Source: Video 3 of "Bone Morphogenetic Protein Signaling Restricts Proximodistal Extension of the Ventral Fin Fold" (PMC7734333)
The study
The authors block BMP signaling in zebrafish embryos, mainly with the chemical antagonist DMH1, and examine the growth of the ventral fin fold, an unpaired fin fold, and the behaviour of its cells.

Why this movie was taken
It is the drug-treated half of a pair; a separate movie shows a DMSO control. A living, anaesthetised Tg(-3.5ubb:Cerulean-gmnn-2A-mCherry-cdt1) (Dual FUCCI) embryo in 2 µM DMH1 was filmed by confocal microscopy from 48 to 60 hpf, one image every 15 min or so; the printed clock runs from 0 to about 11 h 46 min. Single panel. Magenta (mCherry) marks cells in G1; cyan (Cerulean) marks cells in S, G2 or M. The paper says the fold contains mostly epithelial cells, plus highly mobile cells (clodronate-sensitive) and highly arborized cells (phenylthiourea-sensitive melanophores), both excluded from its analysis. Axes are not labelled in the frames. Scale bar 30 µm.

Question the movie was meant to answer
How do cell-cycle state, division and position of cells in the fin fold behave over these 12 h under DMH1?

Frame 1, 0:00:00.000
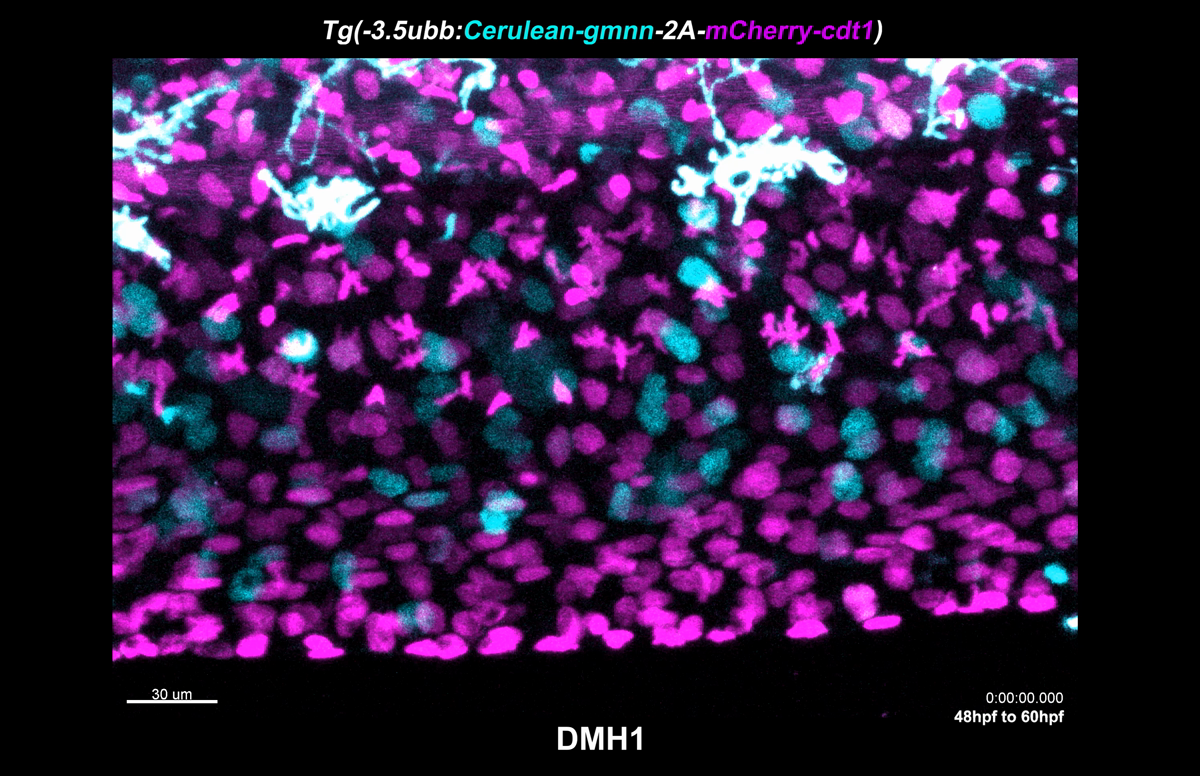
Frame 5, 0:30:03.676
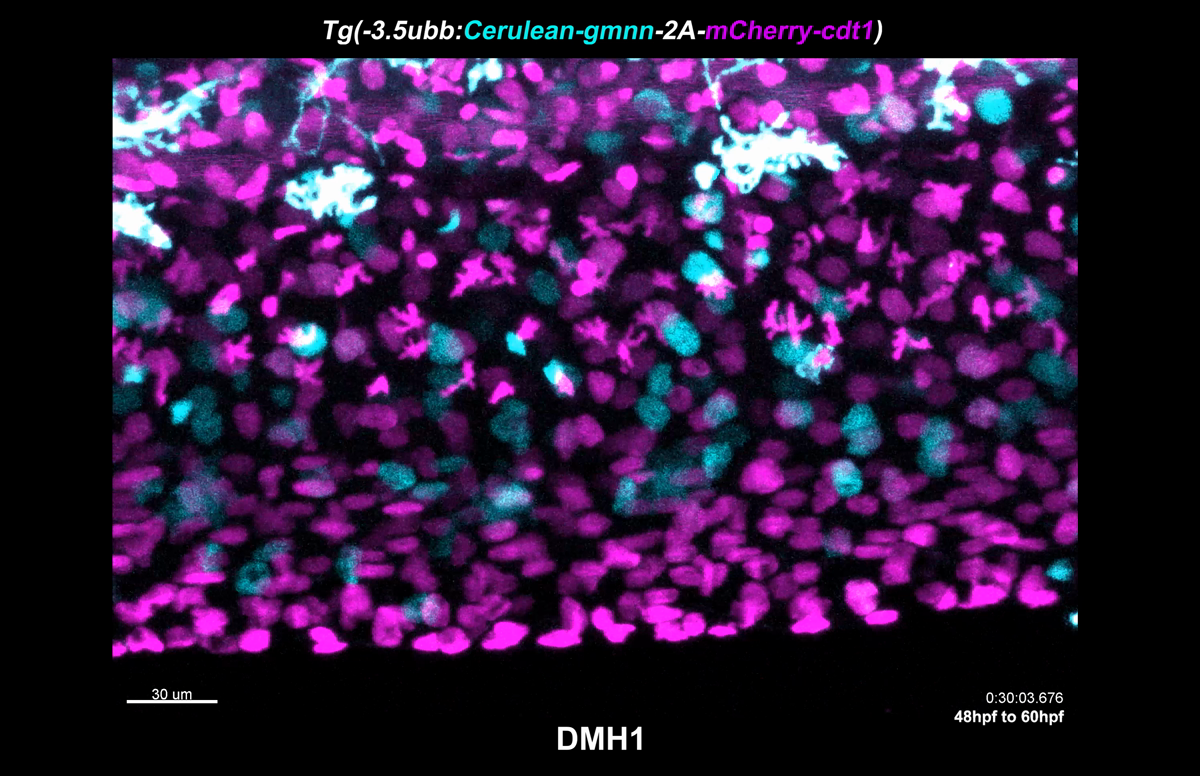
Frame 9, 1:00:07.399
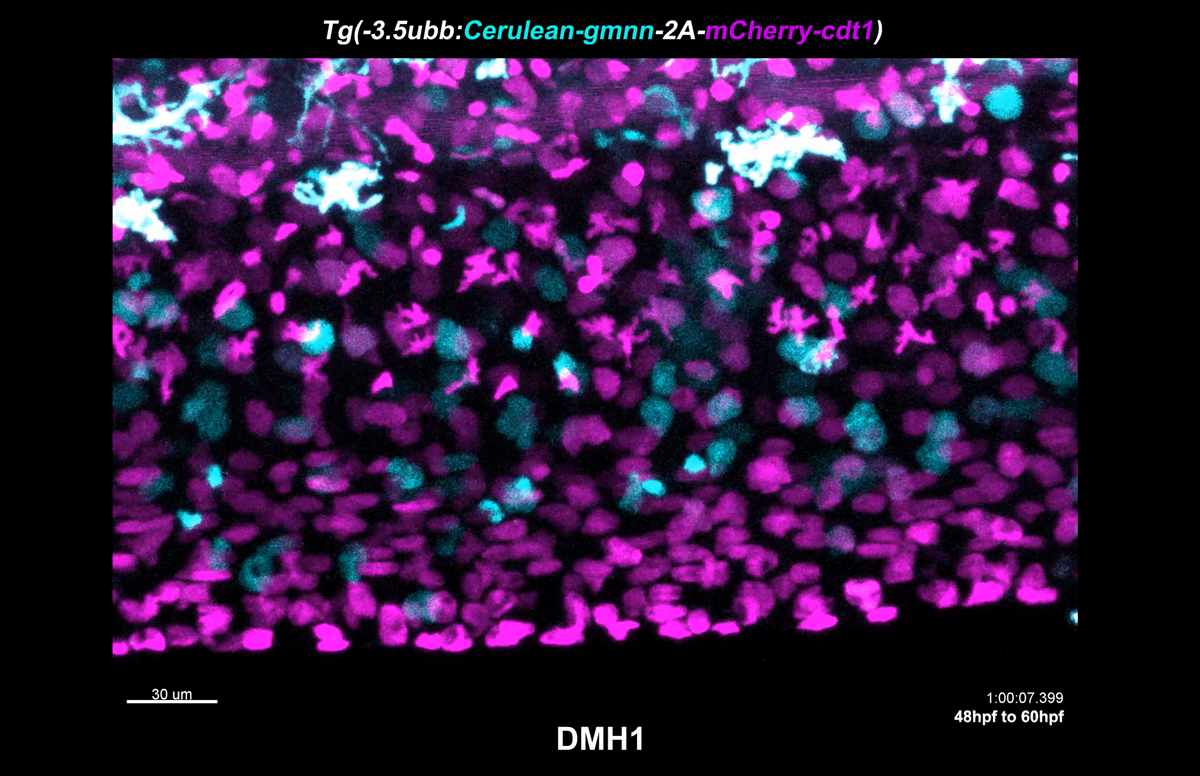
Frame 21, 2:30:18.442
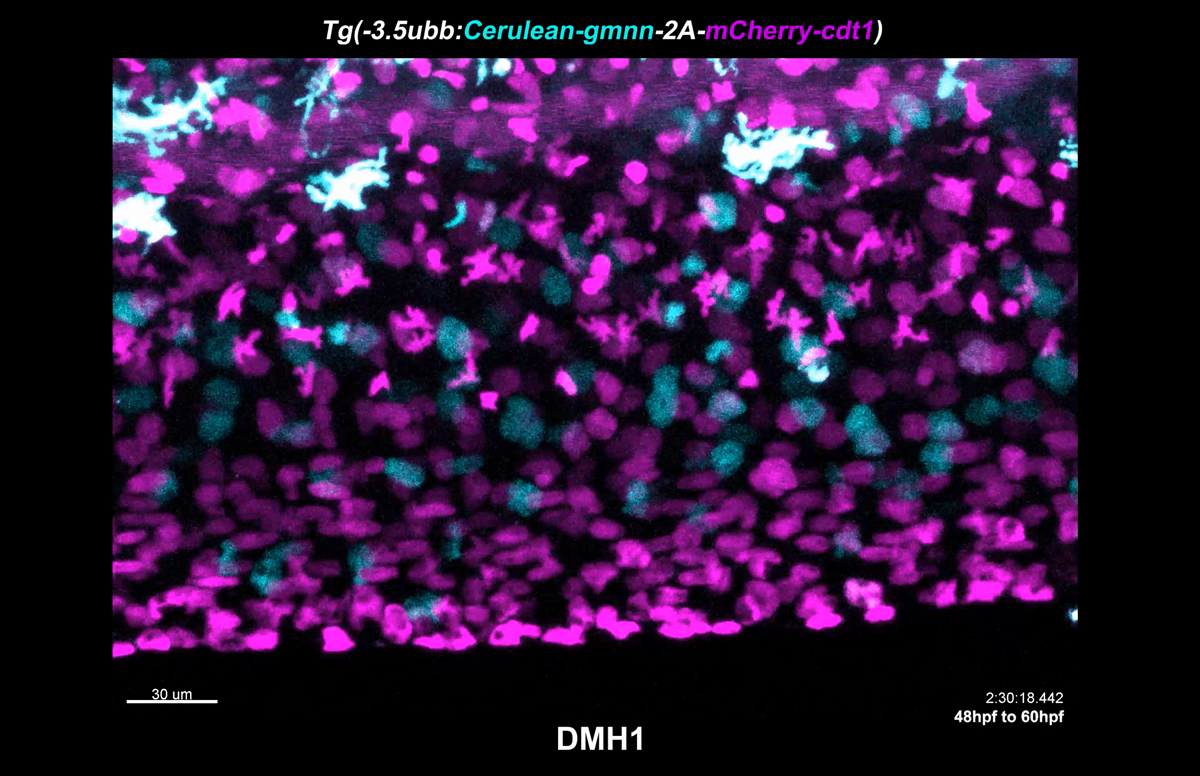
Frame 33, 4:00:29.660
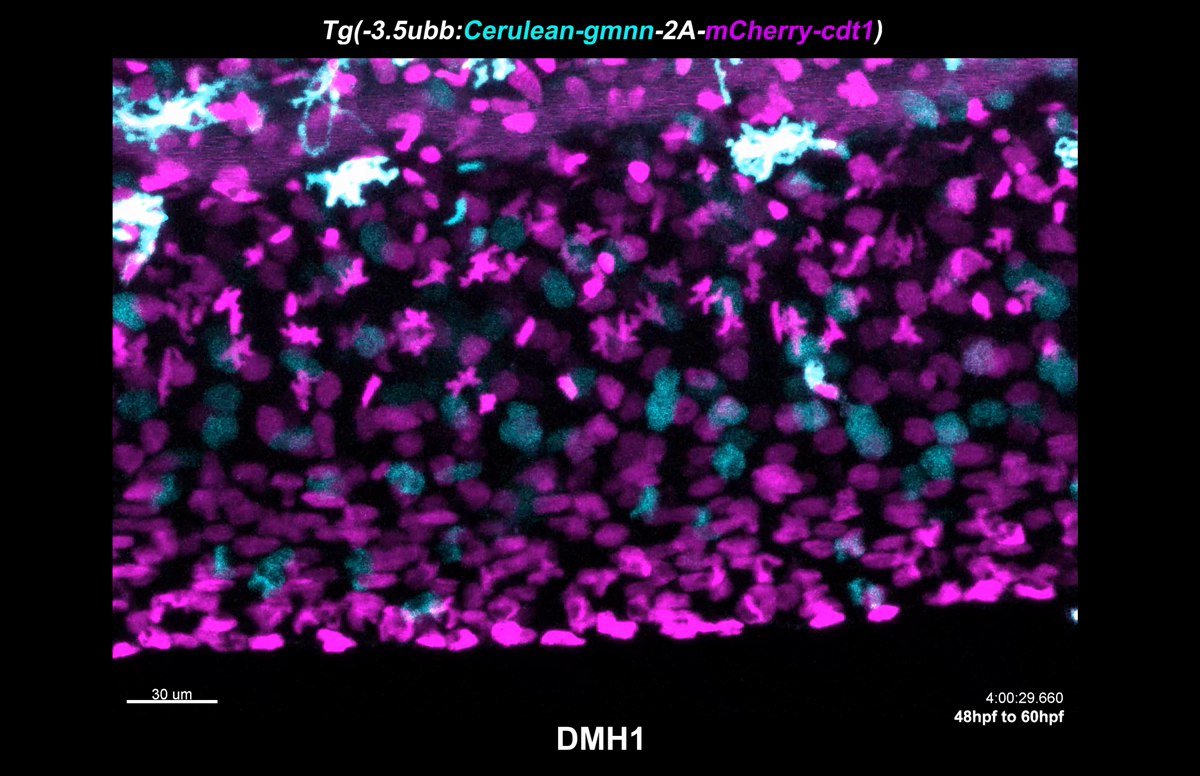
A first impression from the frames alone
Too few divisions for the size of the geminin-positive pool, especially after 5:30. The notes count about 50 geminin-positive nuclei or cells throughout, but only about 20 probable divisions in 11.8 h, at most four of them after 5:30. If every geminin-positive nucleus were heading for mitosis at steady state, pool divided by flux gives a mean S/G2/M residence near 30 h, and several times longer in the second half. That is long for embryonic epidermis. It suggests that many nuclei are held in G2, cycle very slowly or endoreplicate, so reporter signal here is not a measure of proliferation. The control's rough counts (10-25 positive, about four divisions) give a similar mismatch, so this may be a property of the fold at this age and not of DMH1. Dimming and missed late mitoses could inflate it.

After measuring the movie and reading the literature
Cells marked as dividing mostly do not divide
In one drug-treated zebrafish fin fold, 46 of 50 cells carrying a marker of DNA copying and preparation for division at 5.5 hours still carried it, undivided, six hours later; why they wait is untested.

What cannot be settled comes first. There is one embryo per arm and no DNA content, mitotic stain or light-dose series, so the cause of what follows is untested, and S cannot be told from G2.

The Dual FUCCI reporter turns cells cyan from S phase until they divide. The first reader saw many cyan nuclei and few divisions. Following nuclei one by one confirms it for this embryo. About 50 epithelial nuclei are cyan at 5:30; over the next 6.25 h, four lose the signal abruptly and 46 keep it. Fading does not explain this: the same test flags 11 of 11 nuclei seen dividing earlier, dim ones included, while no persistent nucleus falls below 0.68 between steps. From 1 h, 14 of 47 curated nuclei leave.

The reader's 30 h assumes steady state. Mean residence is about 19 h before 5:30 and about 54 h after, but that change is only suggestive (p = 0.066). Entry is not steady either: clear new cyan onsets stop by 4:15 in DMH1 and by about 5:30 in DMSO.

The control partly agrees. Seven of 10 DMSO nuclei also stay undivided, so long residence is not peculiar to DMH1. Yet DMSO divided late in 3 of 10 against 4 of 50 (p = 0.08). Endoreplication is not supported: area is roughly flat, though coarse and with a few nuclei enlarging.

My leading reading, at about 40%, is slow S/G2 plus a stall from imaging or mounting. Entry stops in both filmed embryos, two late DMH1 mitoses show no daughters, both colours fade in DMH1, and light is reported to block mitotic entry in cultured cells (PMC10620154). Against it, DMSO divides to about 10 h, and its mitoses take 45-75 min from early on, compared with about 30-60 min in early DMH1, so prolonged mitosis is not a late or drug-specific sign. Developmental quiescence with a long S/G2 (30%) fits the loss of entry in both and needs no damage; published fin-fold division rates fall with age (PMC3527495). A hold caused by BMP loss has about 20%.

The paper plots the cyan fraction (Fig 2D) and divisions per 12 h (Fig 2G). This movie fits the low end of the latter. In the parts read it does not join them or follow fates, and it calls cyan cells proliferating. Its division counts do not depend on this point. What remains new is the fate count itself; pauses in S/G2 and light-induced stalls are known kinds. Low-dose imaging with EdU chase and phospho-histone staining of unfilmed siblings would decide.

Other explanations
1. Developmental quiescence (about 30%). For: entry stops in both arms; Cerulean-positive fraction falls with age (Fig 2D); fin-fold divisions fall from 2 to 4 dpf (PMC3527495). Against: by itself it should drain the pool through mitosis; here 46 of 50 stay. A long S/G2 would reconcile them, and would need no imaging damage.
2. S or G2 hold caused by BMP inhibition (about 20%). For: early entrants go 7-11 h undivided; 4 of 50 divide late against 3 of 10 in DMSO. Against: p = 0.08, one embryo each; long residence is also seen in DMSO (7 of 10); dim nuclei like the persistent ones can divide (#79, #55, #35).
3. Endoreplication (<5%). Area roughly flat and no geminin oscillation. Some nuclei did enlarge (#16, #10, up to 1.5x), and the measure is coarse, so not excluded.
4. Missed divisions (<5% as main cause). 11 of 11 known mothers are detected. However, the site-based version missed #88, and overlapping nuclei of the two fold faces could hide a few.
5. Cyan unrelated to cell cycle (<5%). Against: lost after division, rises as magenta falls. Hollow, misshapen distal nuclei could be stressed cells.

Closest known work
PMC7734333 (source, opened): same embryos; pool and division counts separately. Left as new: per-nucleus fate (46 of 50 undivided) and loss of entry in both movies.
PMC10620154 (opened, passages): light inhibits mitotic entry and prolongs mitosis, worse late in 12 h imaging. Nearest for the stall; differs in being RPE1 cells at 488 nm, 3 min interval, with dose controls.
PMC3527495 (opened, passages): zebrafish fin-fold divisions fall from 2 to 4 dpf. Nearest for the tissue; no S/G2 residence in the passages read.
PMC12571905 (opened, searched for G2 and FUCCI, no match): not relevant.
PMC5953539 (abstract only): Drosophila tracheoblasts pause in G2 48-56 h and grow. PMC4202296 (abstract only): FUCCI green-phase length as G2-arrest readout in irradiated HeLa.
From memory, not opened: Gudipaty et al. 2017, epithelial cells paused in G2 (the id tried was unavailable); it could make this simply known.

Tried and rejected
Steady-state pool/flux (30 h): replaced by per-nucleus fate, as rates may change and entry is not constant. Raw track ends: linker swaps between neighbours, so checked as strips. Automatic peak counts: inflated. Bleaching: rejected as the main cause by the drop test. My first reading that entry loss belonged to DMH1 was withdrawn: DMSO loses entry too. My first reading that late mitoses were specially prolonged was narrowed to two cells, since DMSO mitoses take 45-75 min throughout. Site-based falls (17, 10, 9, 0 in DMH1) include daughters fading and missed #88, so not used as division counts. Bursts at t3-5 and t16-22: too few events. Searches for zebrafish epidermal S/G2 length found no direct match.

